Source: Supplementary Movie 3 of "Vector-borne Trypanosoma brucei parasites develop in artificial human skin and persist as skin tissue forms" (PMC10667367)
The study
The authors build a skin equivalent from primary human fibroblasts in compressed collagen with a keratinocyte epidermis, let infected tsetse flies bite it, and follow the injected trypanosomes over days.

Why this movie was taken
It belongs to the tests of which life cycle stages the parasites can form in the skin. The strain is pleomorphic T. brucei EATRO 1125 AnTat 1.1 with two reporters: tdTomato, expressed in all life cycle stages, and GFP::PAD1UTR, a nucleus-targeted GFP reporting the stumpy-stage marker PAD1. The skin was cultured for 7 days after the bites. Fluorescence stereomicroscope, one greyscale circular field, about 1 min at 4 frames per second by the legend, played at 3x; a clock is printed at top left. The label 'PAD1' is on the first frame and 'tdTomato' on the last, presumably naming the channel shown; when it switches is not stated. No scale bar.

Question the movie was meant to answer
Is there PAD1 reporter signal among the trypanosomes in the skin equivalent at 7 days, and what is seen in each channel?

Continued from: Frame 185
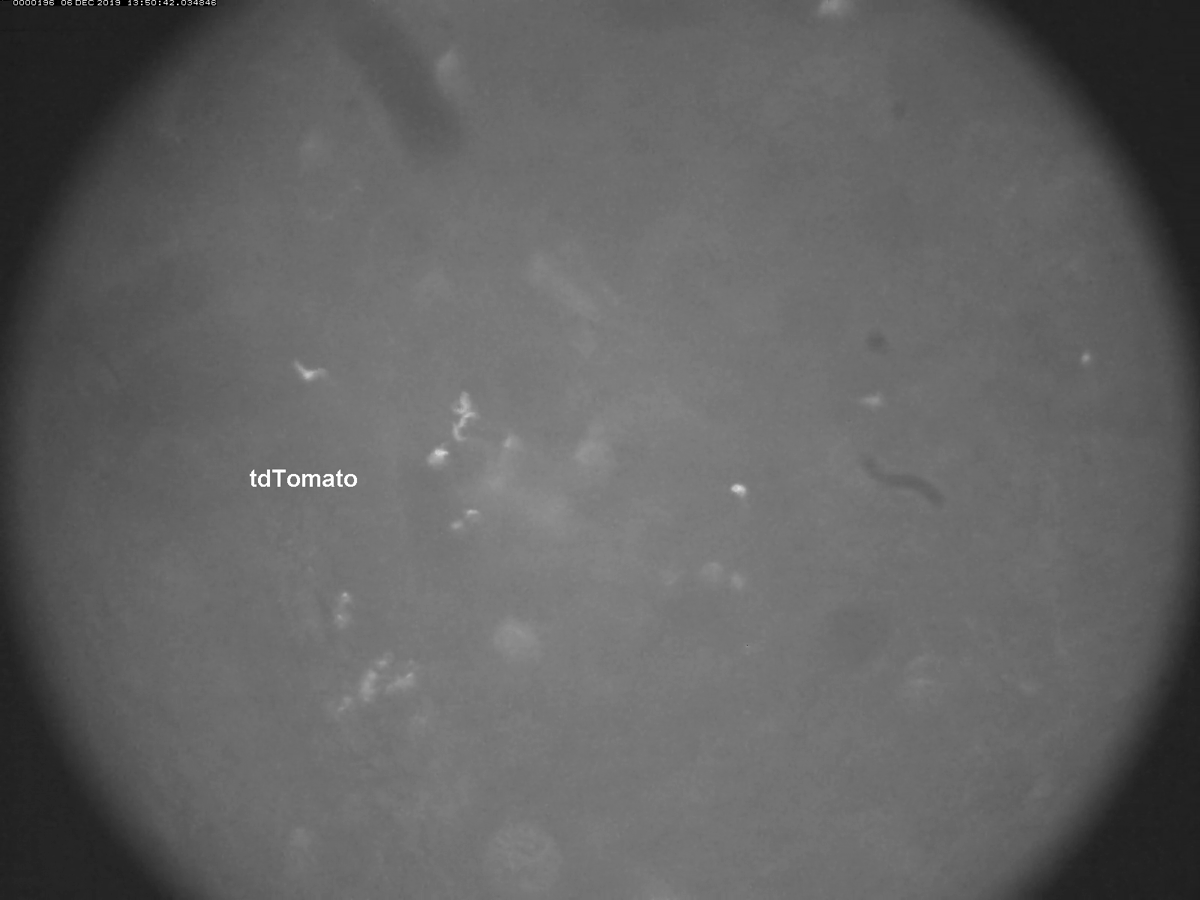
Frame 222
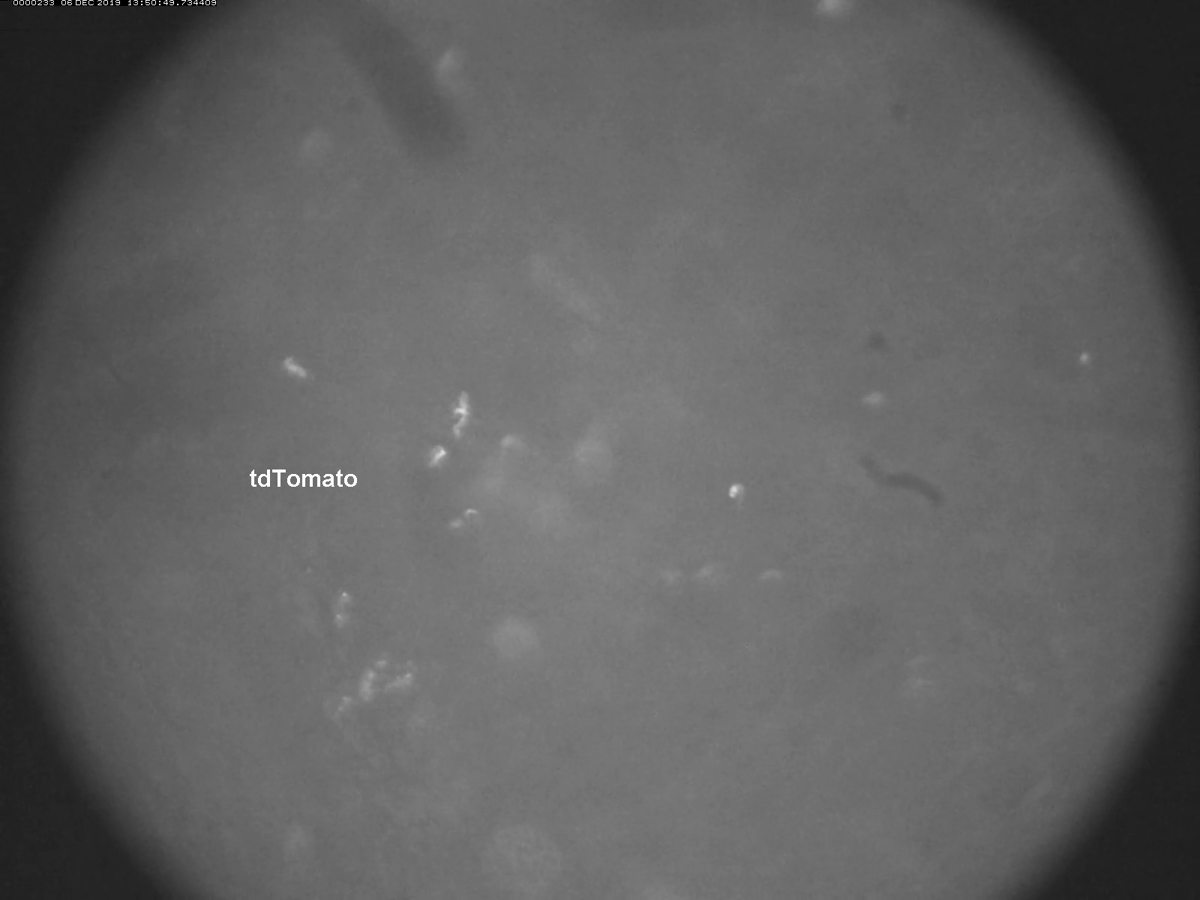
At least one trypanosome can travel through this matrix. A slightly blurred parasite in the row beyond the autofluorescent patch only wavers back and forth at first. It then pulls away from its two stationary neighbours, mostly in the last three seconds, and ends a little more than one body length from its start. It probably found a passable gap, or lies in a looser layer at another depth. It is another live cell that showed no detectable PAD1 reporter, although its poor focus could hide a faint nucleus.

The other active cells still flex largely in place. The cell above the label alternates between wavy and V-shaped, then shortens and shifts by less than a body length. The bright compact signal nearer the traveller turns upright and ends as a tight arch, probably a parasite bent back on itself. The overlapping pair bends and draws into a narrower line, but its fork remains unresolved. The lower clusters still barely change.

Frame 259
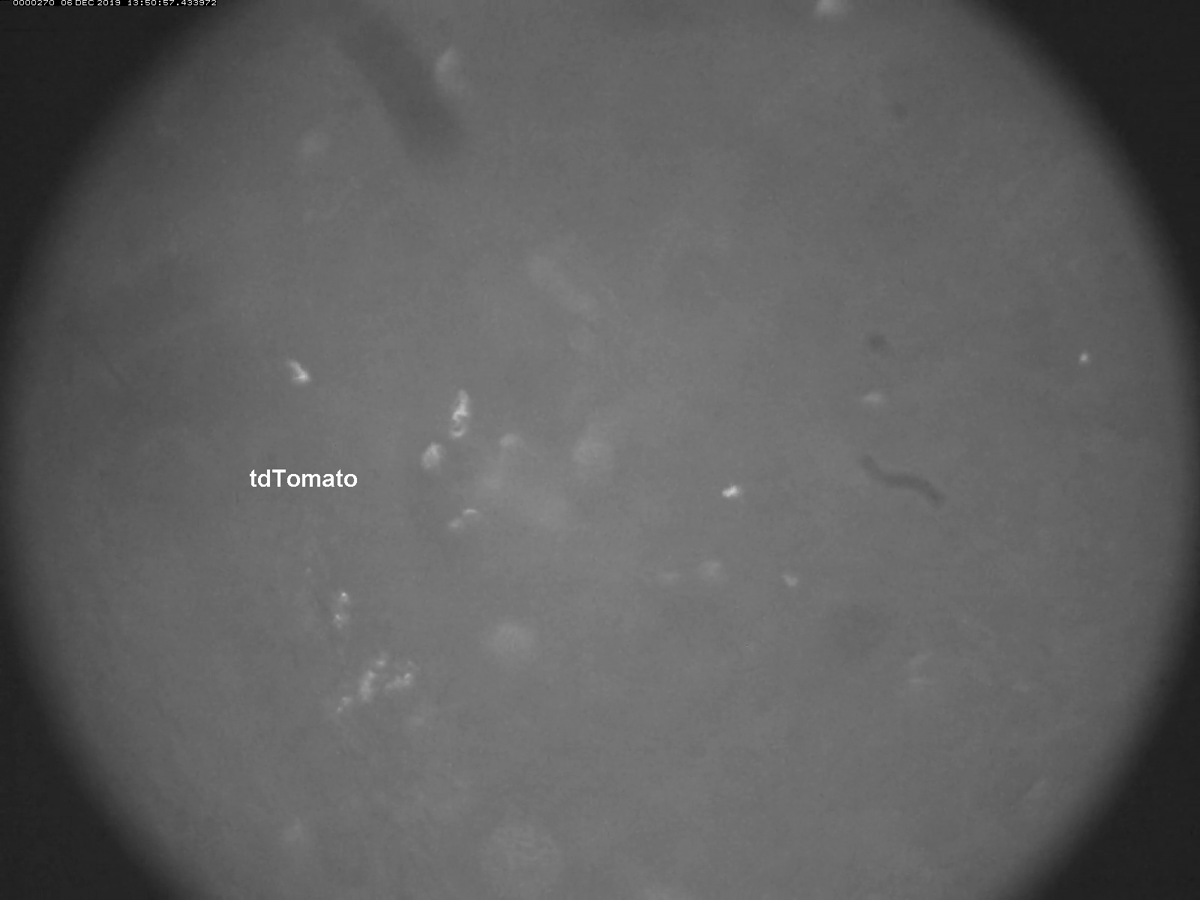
The travelling trypanosome has run into resistance again, so its motion is a short run followed by a stall, much like the stop-and-go of the PAD1-positive nucleus earlier. It gains roughly half a body length in the first second or two, then only shifts slightly back and forth while its outline becomes more compact. It probably reached the end of a gap in the collagen, although a spontaneous pause or reversal of flagellar beating would look similar.

The cell above the label shortens, bends and briefly extends a thin end, probably its flagellar tip, before folding again. The arched parasite near the traveller opens into a short, oblique body, which supports reading it as a cell bent back on itself. Where the PAD1-positive nucleus was last seen, the upper body's near end curls into a hook while its far end changes less, and the lower body swings from lengthwise to a crosswise crescent. Two cells or one dividing cell remain possible. The lower clusters still barely change.

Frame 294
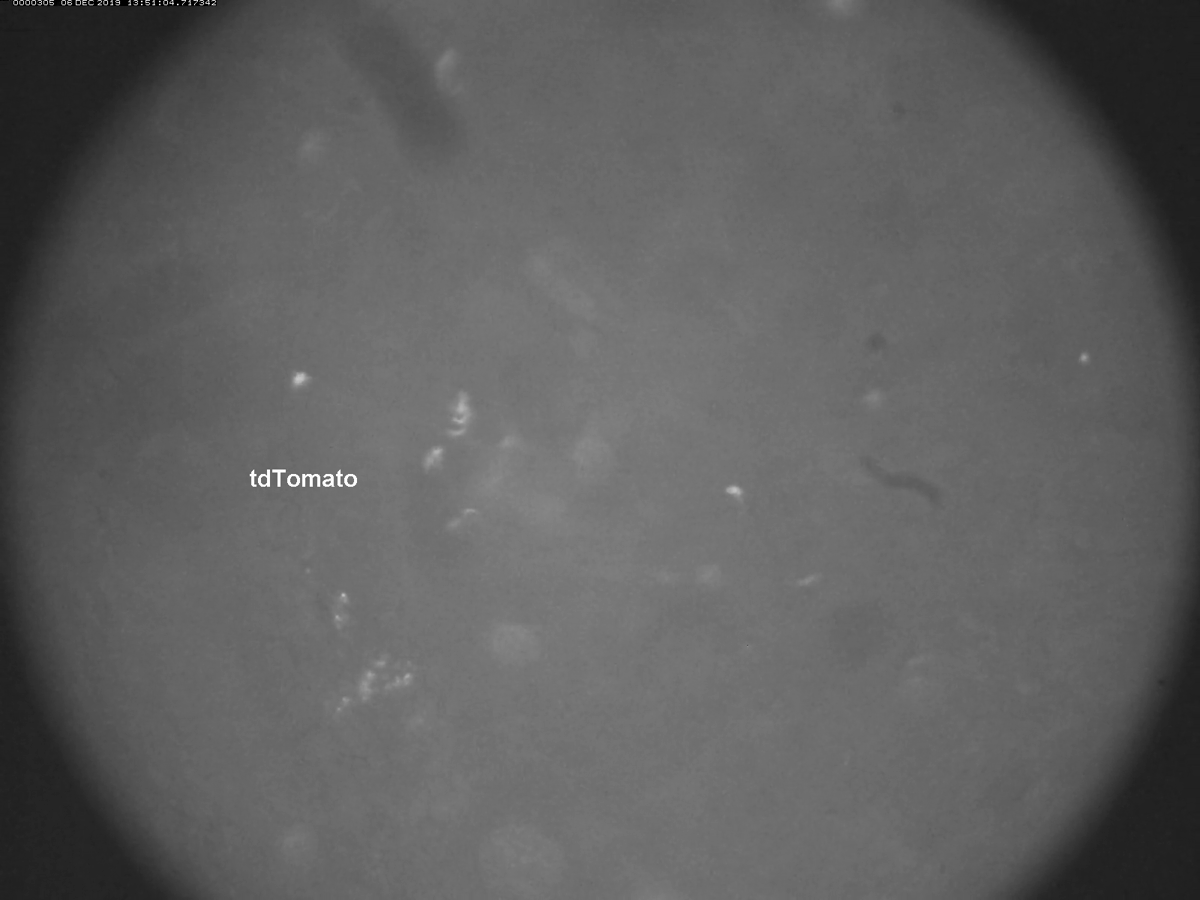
The travelling trypanosome gets going again, so its stall was a pause rather than a dead end. It stays almost still for about five seconds, then stretches into a slender shape and moves most of a body length in the direction of its earlier run. A beating cell probably straightens as it slips into a passable gap in the collagen, though a change in flagellar beating could also restart it.

The cell above the label flexes in place, opening from a bend into a broad crescent and then folding to a compact point, so outline alone cannot identify a stumpy form. Where the PAD1-positive nucleus was last seen, the signal resolves into stacked bands, either the zigzag of one tightly bent cell or a bent cell lying above the crescent of a second. The lower clusters remain still.

After about a minute, this field shows one convincing PAD1-positive nucleus. A dozen or so tdTomato signals accompany it, of which about five or six bodies bend or travel and are clearly live parasites, while the others keep their shape and place. PAD1 reporter expression is therefore present in a minority of the parasites here, and cell-cycle arrest remains untested.

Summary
In mammalian hosts, proliferating trypanosomes can respond to a density signal by becoming stumpy. GFP::PAD1UTR reports this in the nucleus, while tdTomato marks every stage.

In the PAD1 channel (13:50:01 to about 13:50:32), one compact, nucleus-like signal stayed bright. It wavered and stepped against still tissue, made its quickest burst at about 13:50:07, was almost held around 13:50:11–13:50:19, then wandered and made a short, steady run by 13:50:32. Its path folded back, ending only about three of its own widths from its start. A swimming cell hindered by matrix fits best, and bending of a body held in place could carry the nucleus over much of this path; the fibres around it were not resolved.

By 13:50:34 the tdTomato channel showed a dozen or so signals, including elongated bodies where that nucleus had been. Several flexed largely in place, changing between compact, wavy and crescent shapes. One travelled by 13:50:50, stalled by 13:50:57, and ran again by 13:51:04. Flagellar beating therefore often produced bending without progress, probably because collagen confines the cells, and occasionally a short run. Granular clusters lower down barely changed.

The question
The movie answers partly. PAD1 reporter signal is present: the frames from 13:50:01 to 13:50:32 show one small, independently moving point, most likely the nucleus of a living parasite. The tdTomato frames (13:50:34 to 13:51:04) show a dozen or so signals, about five or six of them bodies that are live parasites by their bending or travel. Reporter expression is therefore confined to a minority of the parasites in this field.

An exact fraction is not available. The channels were filmed in turn, faint or out-of-focus nuclei may be missed, the positive nucleus cannot be assigned to one body, and roughly half of the tdTomato signals never moved and are unconfirmed. One field cannot represent the whole skin, and neither channel shows cell-cycle arrest or a mature stumpy form. In other work this reporter was also seen in dividing parasites in the tsetse fly (PMC8448533), so its signal alone does not prove the stumpy stage.

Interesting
First, neighbouring parasites differ in mobility: one runs and stalls while others flex on the spot. Local collagen gaps, attachment, physiological state or a reversal of flagellar beating, as reported for trypanosomes in collagen networks (PMC3499580), could explain this. The difference is clear, its cause is not. Tracking cells in gels of different density with labelled collagen would help separate them.

Second, the clusters below the label are granular and keep their pattern as fixed tissue marks do throughout the tdTomato period, and granular glow also runs through that region in the PAD1 channel. They could be tightly held or quiescent parasites, dying parasites, or autofluorescent granules in fibroblasts, so counting every signal as a parasite may overstate the population. I am unsure. Uninfected skin, spectral imaging, a viability dye and DNA and fibroblast staining would tell.

Third, the PAD1-positive nucleus lay among several tdTomato bodies, some apparently reporter-negative, and its whole path stayed within about one body length of them. Local crowding might raise the density signal, with cells differing in sensitivity, or the positive cell may have switched elsewhere. With one cell this is speculation. Simultaneous two-channel volumes relating PAD1 to local density, combined with quorum-sensing mutants and cell-cycle markers, would test it.

